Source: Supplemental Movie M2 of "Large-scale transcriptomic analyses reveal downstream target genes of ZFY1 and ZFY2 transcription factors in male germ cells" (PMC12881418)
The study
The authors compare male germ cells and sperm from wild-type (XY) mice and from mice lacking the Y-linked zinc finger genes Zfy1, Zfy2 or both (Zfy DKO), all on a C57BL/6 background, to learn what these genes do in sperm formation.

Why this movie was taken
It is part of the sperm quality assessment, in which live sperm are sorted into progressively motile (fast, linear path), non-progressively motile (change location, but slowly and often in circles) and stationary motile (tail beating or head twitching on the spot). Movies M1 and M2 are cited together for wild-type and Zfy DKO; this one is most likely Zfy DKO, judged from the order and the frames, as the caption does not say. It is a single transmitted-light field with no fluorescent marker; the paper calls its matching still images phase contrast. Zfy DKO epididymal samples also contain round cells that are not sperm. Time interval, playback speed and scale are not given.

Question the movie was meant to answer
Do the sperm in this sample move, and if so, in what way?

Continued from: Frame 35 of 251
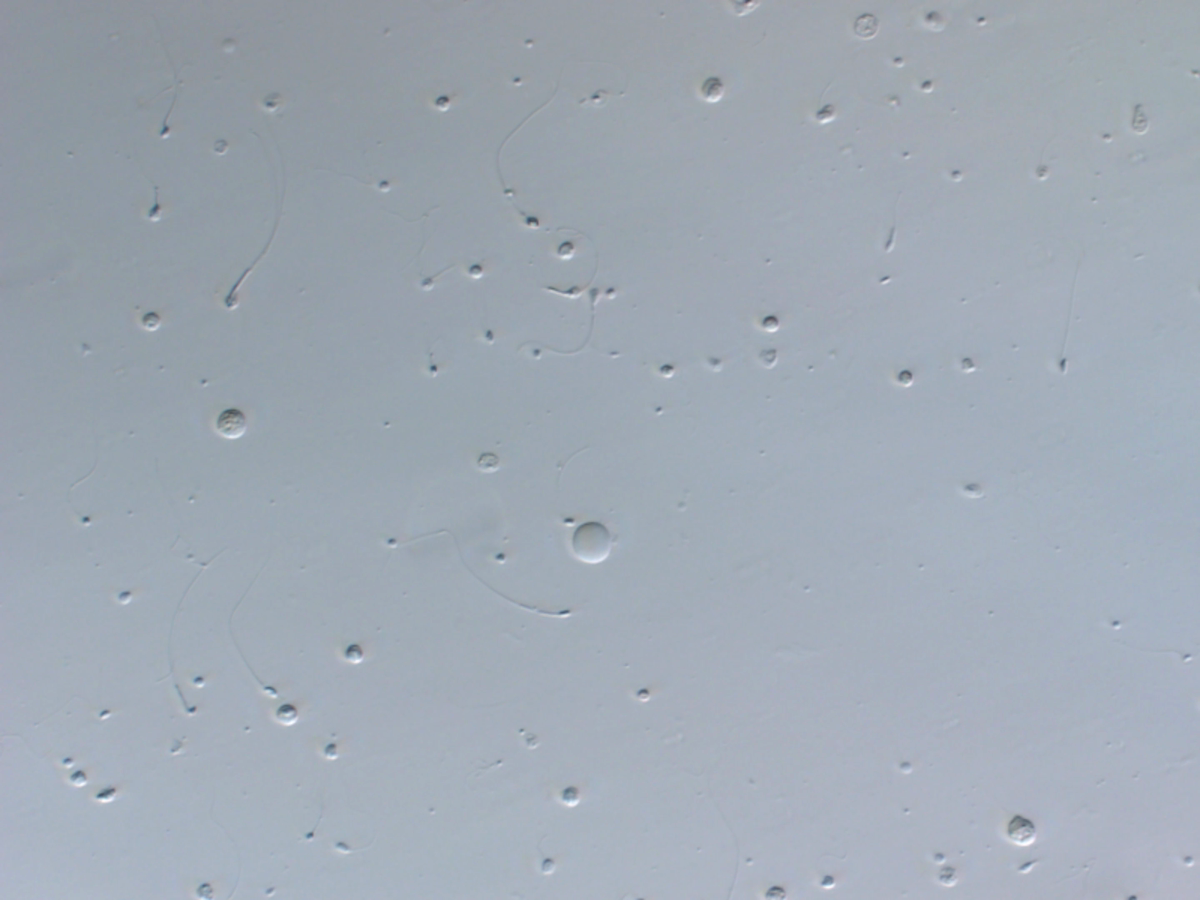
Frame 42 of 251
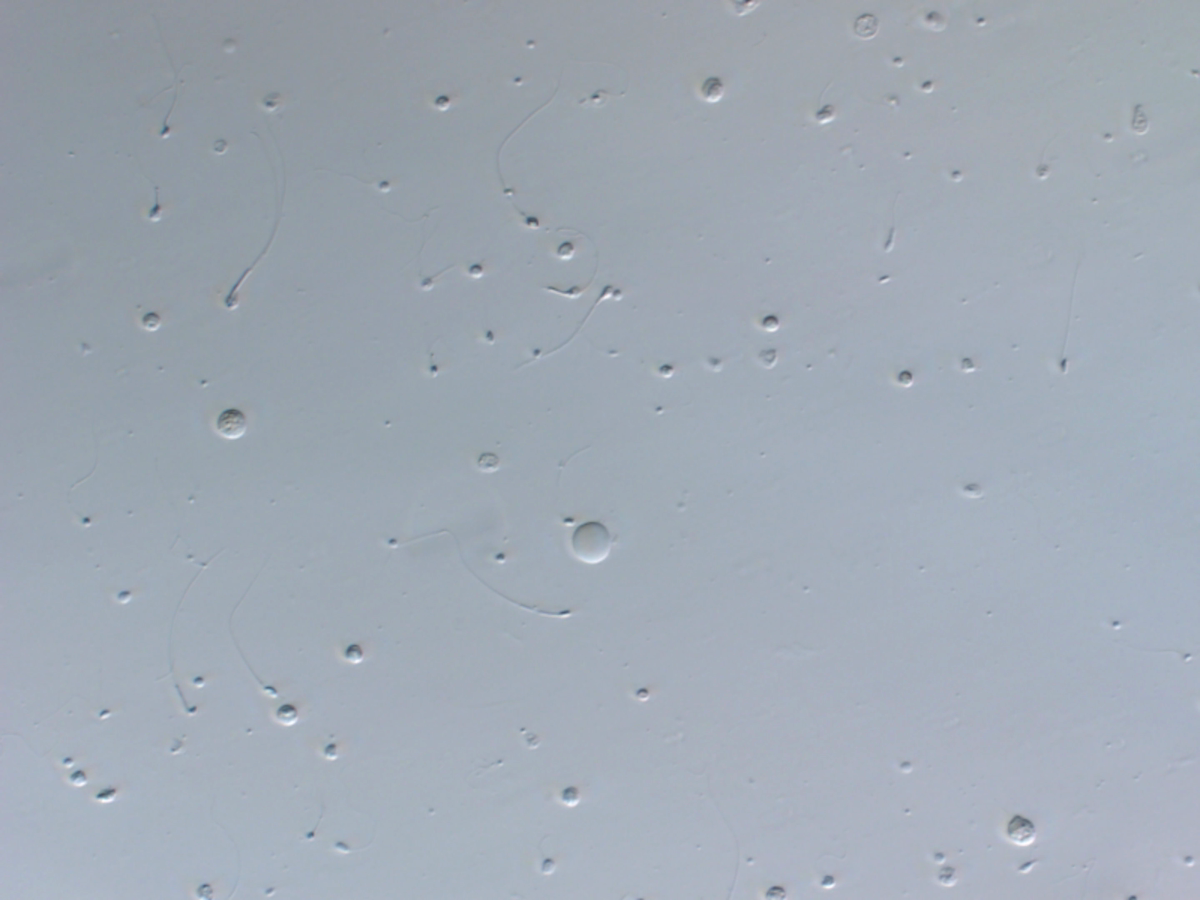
The tethered sperm keeps its axoneme cycling and returns to its extended position at the end of this interval. It opens from a U, swings its head outward, folds through further arches and U-shaped bends, then straightens again. The two fullest extensions are six frames apart, as expected for about two beats at the earlier rhythm. The shapes between them do not repeat exactly, so three frames per beat is only approximate. Either the beat varies slightly or it is being sampled unevenly.

The bead stays put, but the tail continues to slip past it: at extension the part beyond the bead is now only about three fifths as long as in the first beats. The cell is therefore creeping forward while it swings, too slowly to notice within a single stroke.

The rest of the field is informative because nothing moves: the sparsely populated side away from this cell keeps its bodies and small fragments in place, and no swimmer crosses it. That argues against bulk flow as the cause of the bending and shows no progressive sperm entering so far. The other clearly visible long flagella hold their curves; fainter tails come and go with image clarity, which is not evidence of beating.

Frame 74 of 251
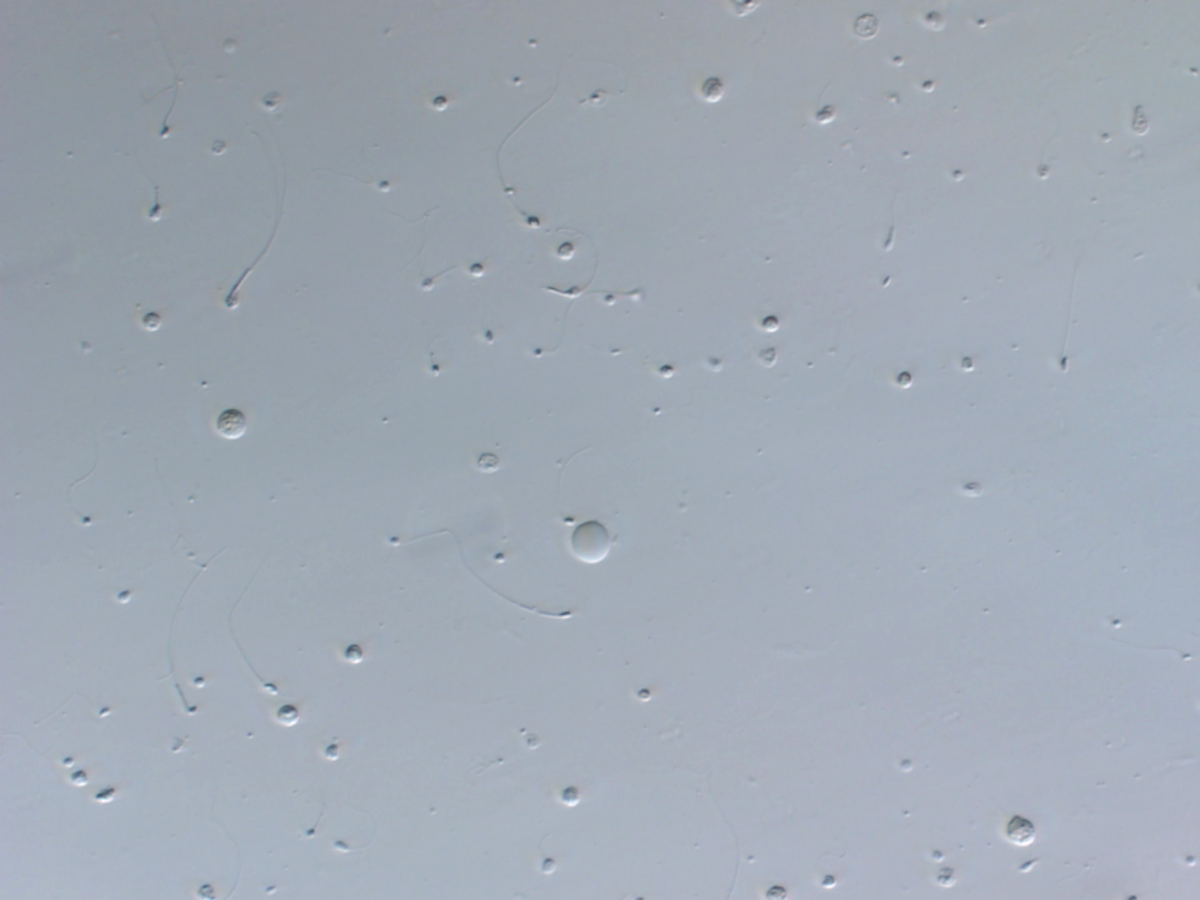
The beating sperm creeps forward through its loose attachment and switches its bending side back again. The straightened flagellum now carries the head past the small round body, and the stretch of tail beyond the bead dwindles until its end lies at the bead, which stays put. The thrust is therefore the cell's own, pulling the flagellum through the contact.

At the start of the interval the tail bulges away from the looped neighbour; within a few frames it passes through nearly straight shapes, and from about frame 53 every bend bulges toward that neighbour, as in the first beats. With the change, the head also begins to travel at a shallower angle. A half roll of a cell with a one-sided beat would flip both the bend and the turning direction, as described for mouse sperm (PMC4354980). A real change in waveform bias remains possible.

The axoneme does not pause: arched and extended shapes alternate about every three frames throughout. This is still not free swimming. The other clear flagella, including the one this sperm now crosses, keep their shapes.

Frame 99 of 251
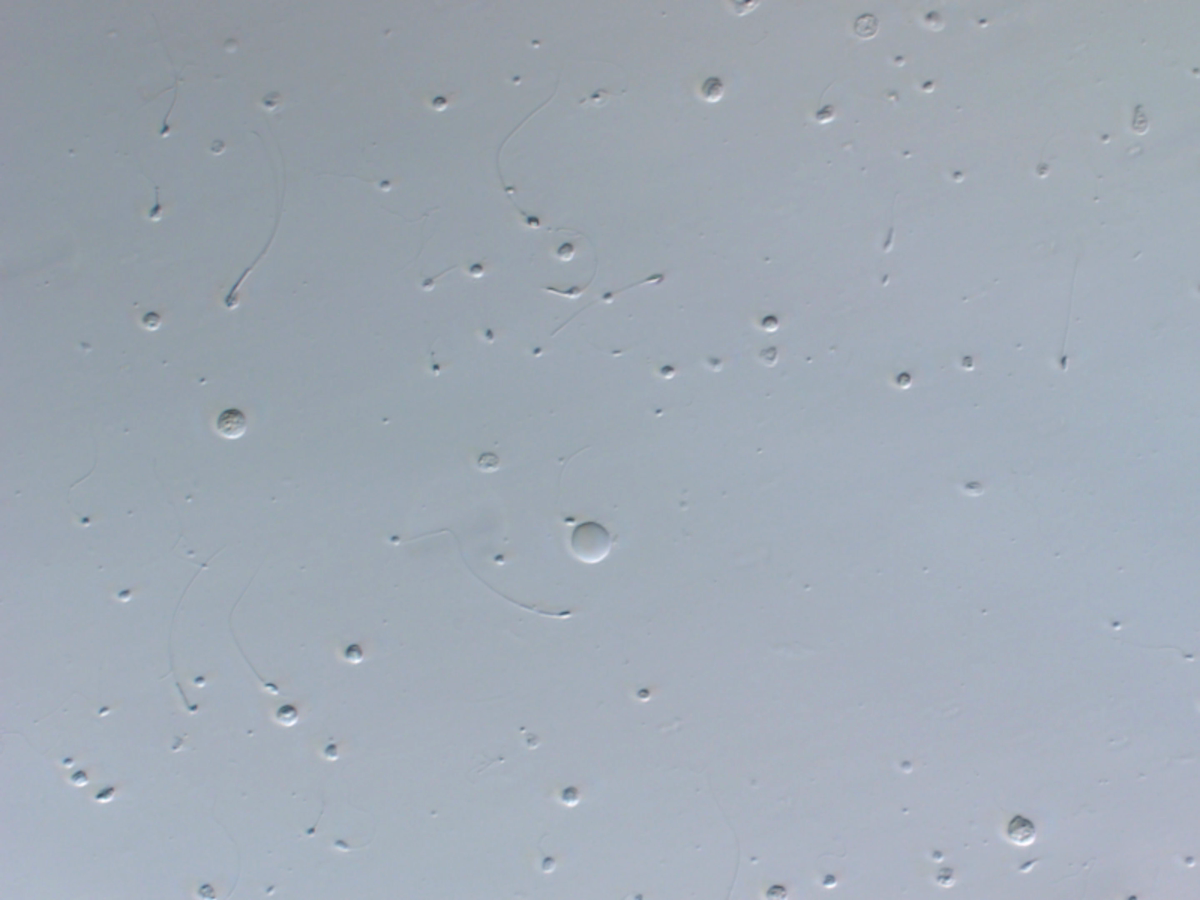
The beating sperm pulls its tail clear of the bead. Until about frame 79 the end of the flagellum still meets the bead when the tail straightens; at frame 80 the curved end swings past it, separated by about a bead's width, and in later folds it sweeps well away. The bead and the small round body stay where they are, so the cell has freed itself by its own thrust. At the last extension the head lies farther beyond the round body than before, by about one head length.

The axoneme keeps the same order of bending, with the bulge toward the looped neighbour and an opposite curve near the tail end, and the shapes recur a little more than three frames apart. Release brings no burst of speed: the advance per beat is much the same before and after. The bead was therefore not the main limit on its progress, and a weak or inefficient beat, or drag from the glass, becomes more likely.

The other clear flagella keep their curves, including the neighbour this sperm crosses.

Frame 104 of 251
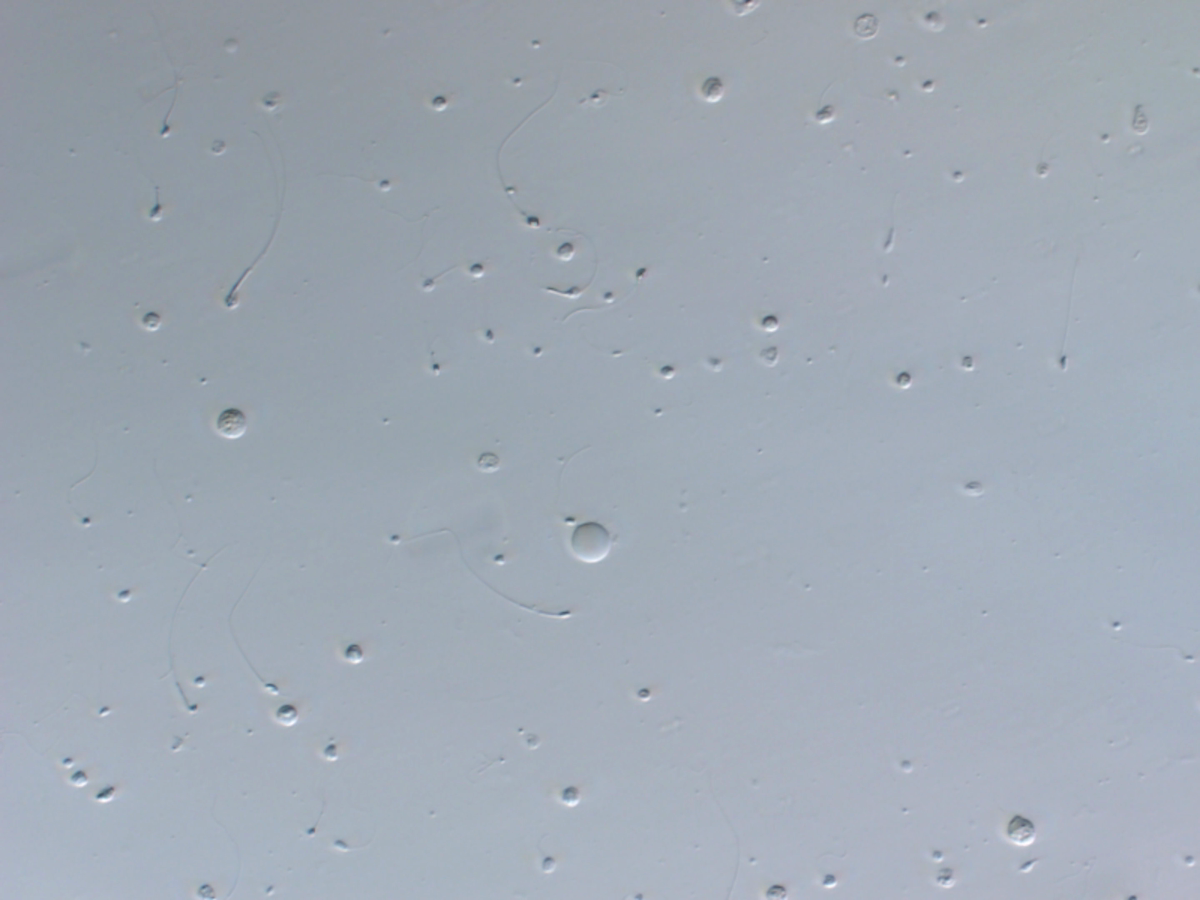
The active sperm, its tail now clear of the bead, switches its bending side a third time. At the start the tail is almost straight; then it bends with the bulge away from the looped neighbour, the head turning toward that side of the field, and three frames later the same bent shape returns. In the previous interval every bend had bulged the other way. The head profile changes at the same time, becoming compact and dark in the bent shapes and elongated when the tail straightens. A half roll about the long axis would explain both changes, although a real shift in which doublets dominate cannot be excluded.

The axoneme keeps its three-frame rhythm. The head returns to almost the same place each cycle, as expected over so short a time for a cell that gains only a small fraction of a head length per beat, so no new attachment needs to be assumed. The round body its tail passes close to does not bend the flagellum around itself.

The other clear flagella remain unbent.

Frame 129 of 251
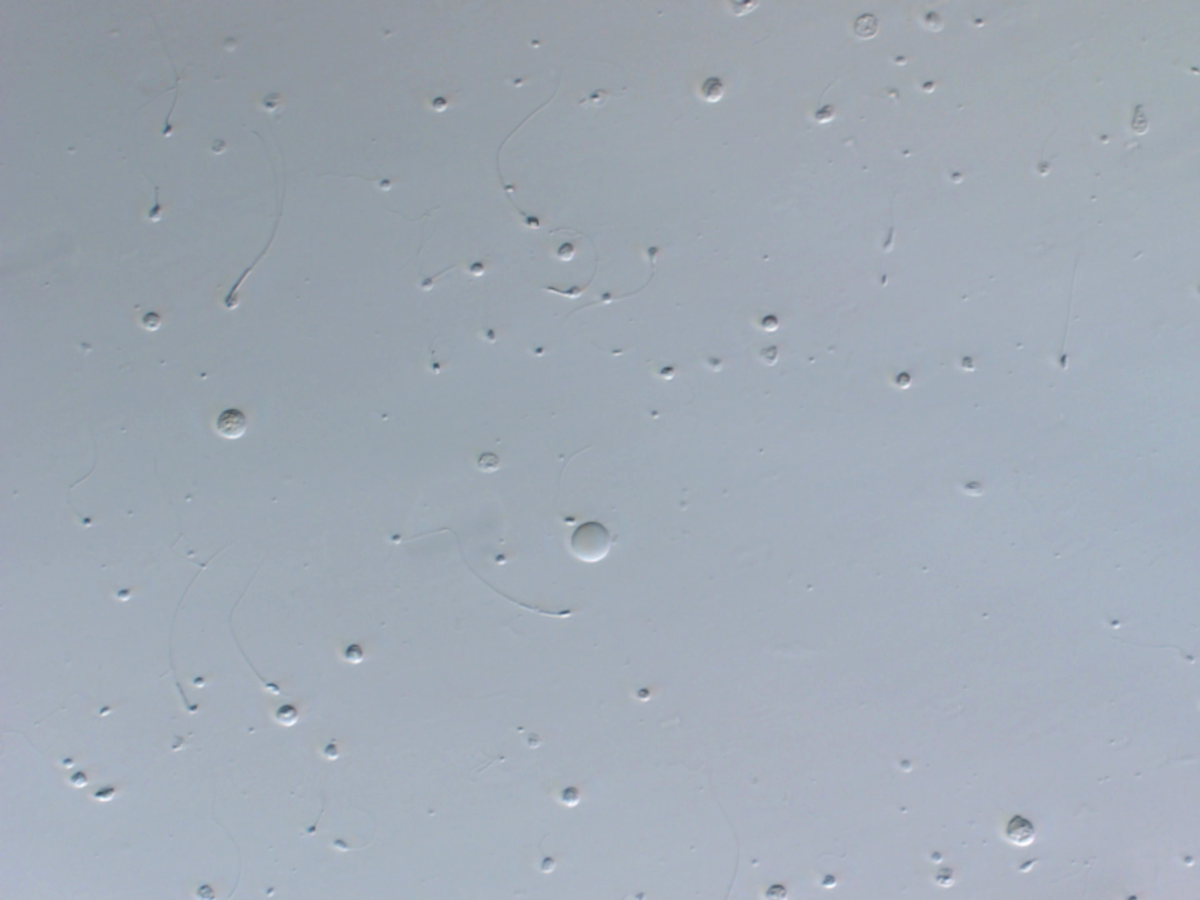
The active sperm creeps forward under its own thrust, and the round body beside its tail offers little visible resistance. The head moves outward by roughly one to one and a half head lengths over these 25 frames, and the free tail end moves the same way by about one, so the whole cell advances rather than merely straightening. The round body stays put, which rules out drift. During the beat the tail lies across that body, passes it on the far side and sometimes flicks its end to the near side without kinking there, as a filament at a slightly different depth would.

The axoneme still organises bends along the tail. S-shapes, nearly straight postures and deep U-shaped folds follow one another, and all the bends near the head bulge away from the looped neighbour. With this bias the head climbs more steeply across the field than it did before the last switch of side, so the one-sided beat also seems to steer.

This is slow displacement, not progressive swimming; the other clear flagella remain unbent.

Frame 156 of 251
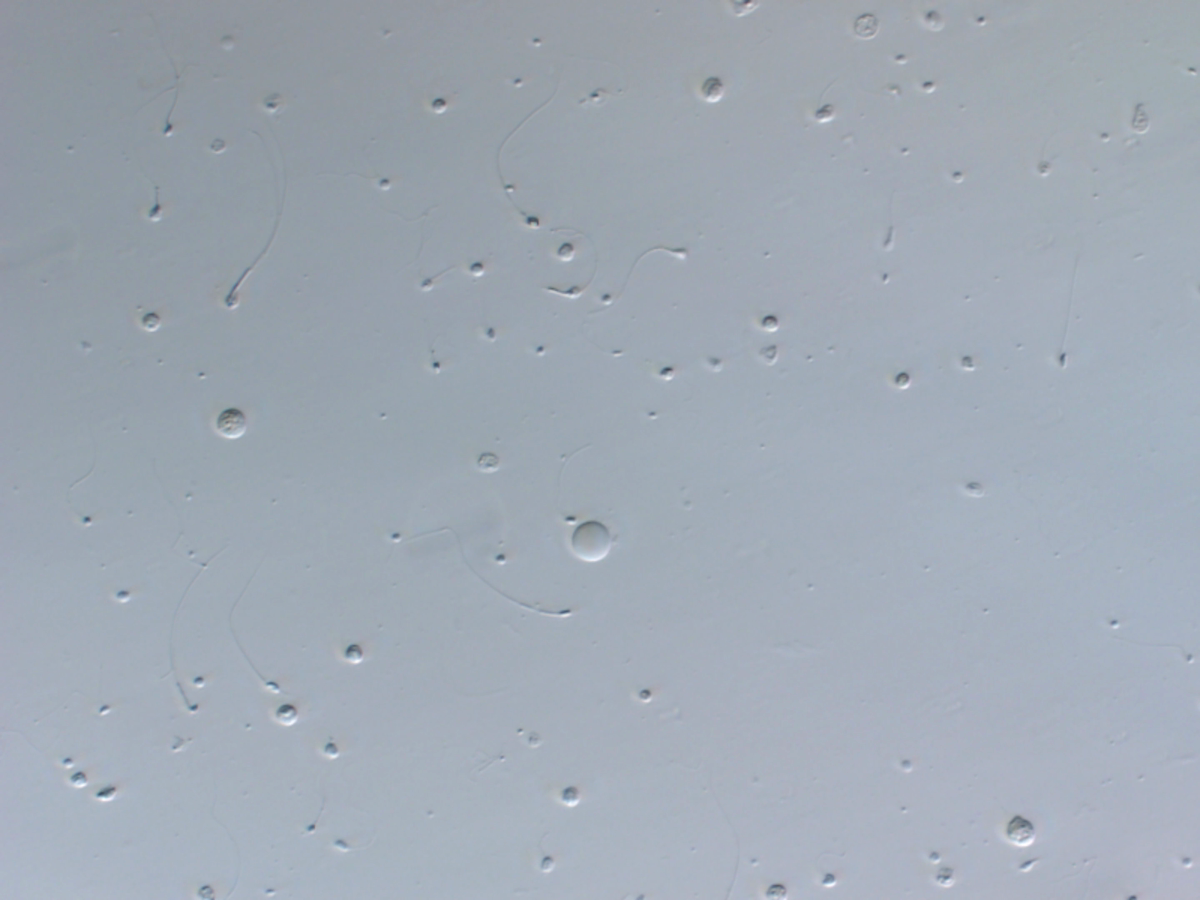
The active sperm advances by about another head length and switches its bending side once more. Up to about frame 142 its tail keeps folding into deep bows that bulge away from the looped neighbour. It then straightens, and from frame 144 it arches to the opposite side stroke after stroke. The change takes only a frame or two and then lasts, so it is neither a gradual drift nor an ordinary back-and-forth half beat. Repeated lasting switches fit occasional rolling of a cell whose beat is biased to one side. A reversal of that bias by the axoneme itself would look similar here. The head turns from compact to elongated around the same time, which favours rolling.

The stretch of flagellum between head and round body lengthens while the part trailing beyond it shortens, and the body stays put, so the cell is passing this object under its own thrust.

This remains slow movement; the other clear flagella hold their shapes.

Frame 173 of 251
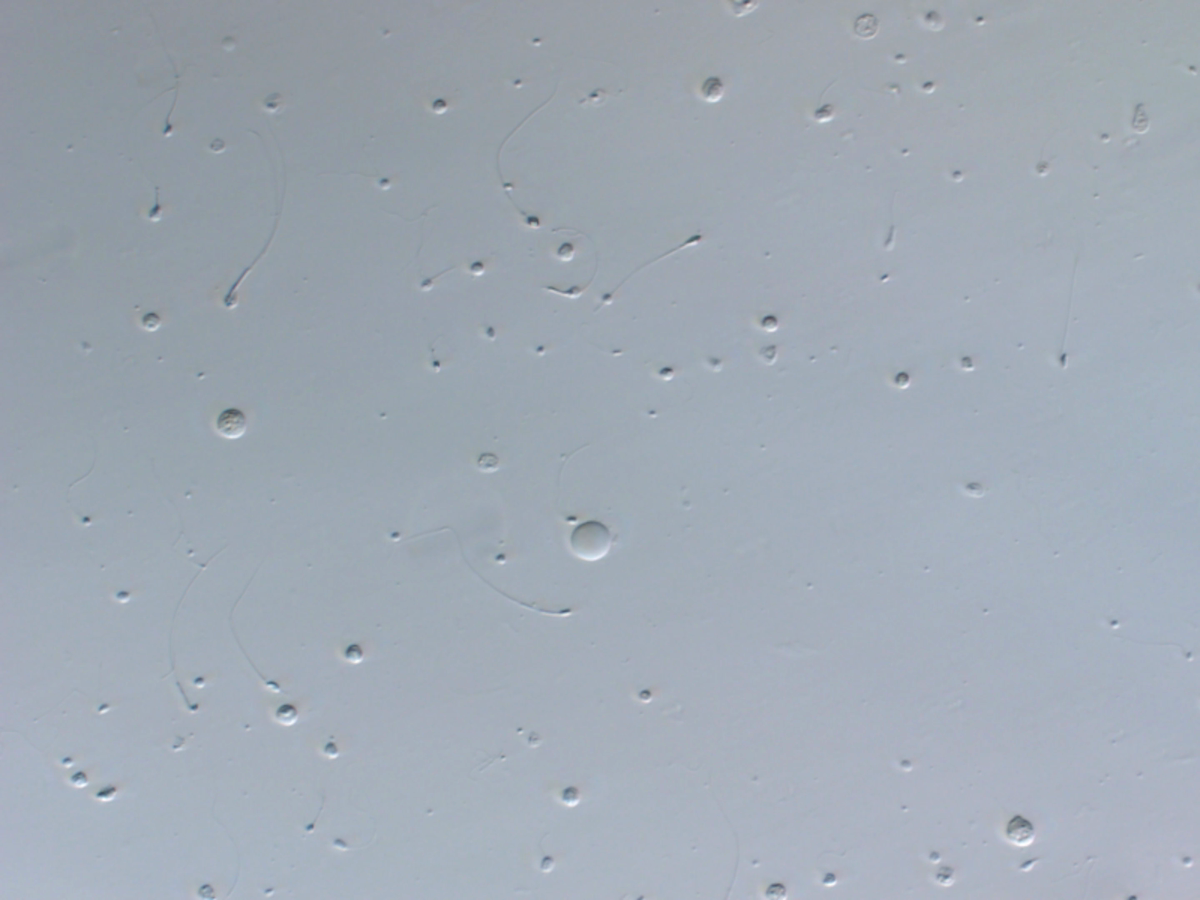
The active sperm is still beating and still creeping forward, at nearly its earlier pace. When straight postures are compared, the head gains about two thirds of a head length since the last interval, and the short stub of tail trailing past the round body moves up by a similar amount. Much of the head's larger motion comes from an arched flagellum straightening, and this hides the small net gain in any one stroke.

The axoneme remains powered. The arch opens, the head swings to one side, falls back and swings out again, while the tail end sweeps beside and beyond the round body. All these arches bulge toward the side of the looped neighbour, so the bias that appeared in the last interval persists, and the head again travels at a shallow angle as it did the previous time the beat had this bias. The recurrence strengthens the link between bending side and steering.

The other clear flagella keep their curves, and no progressive swimmer appears.

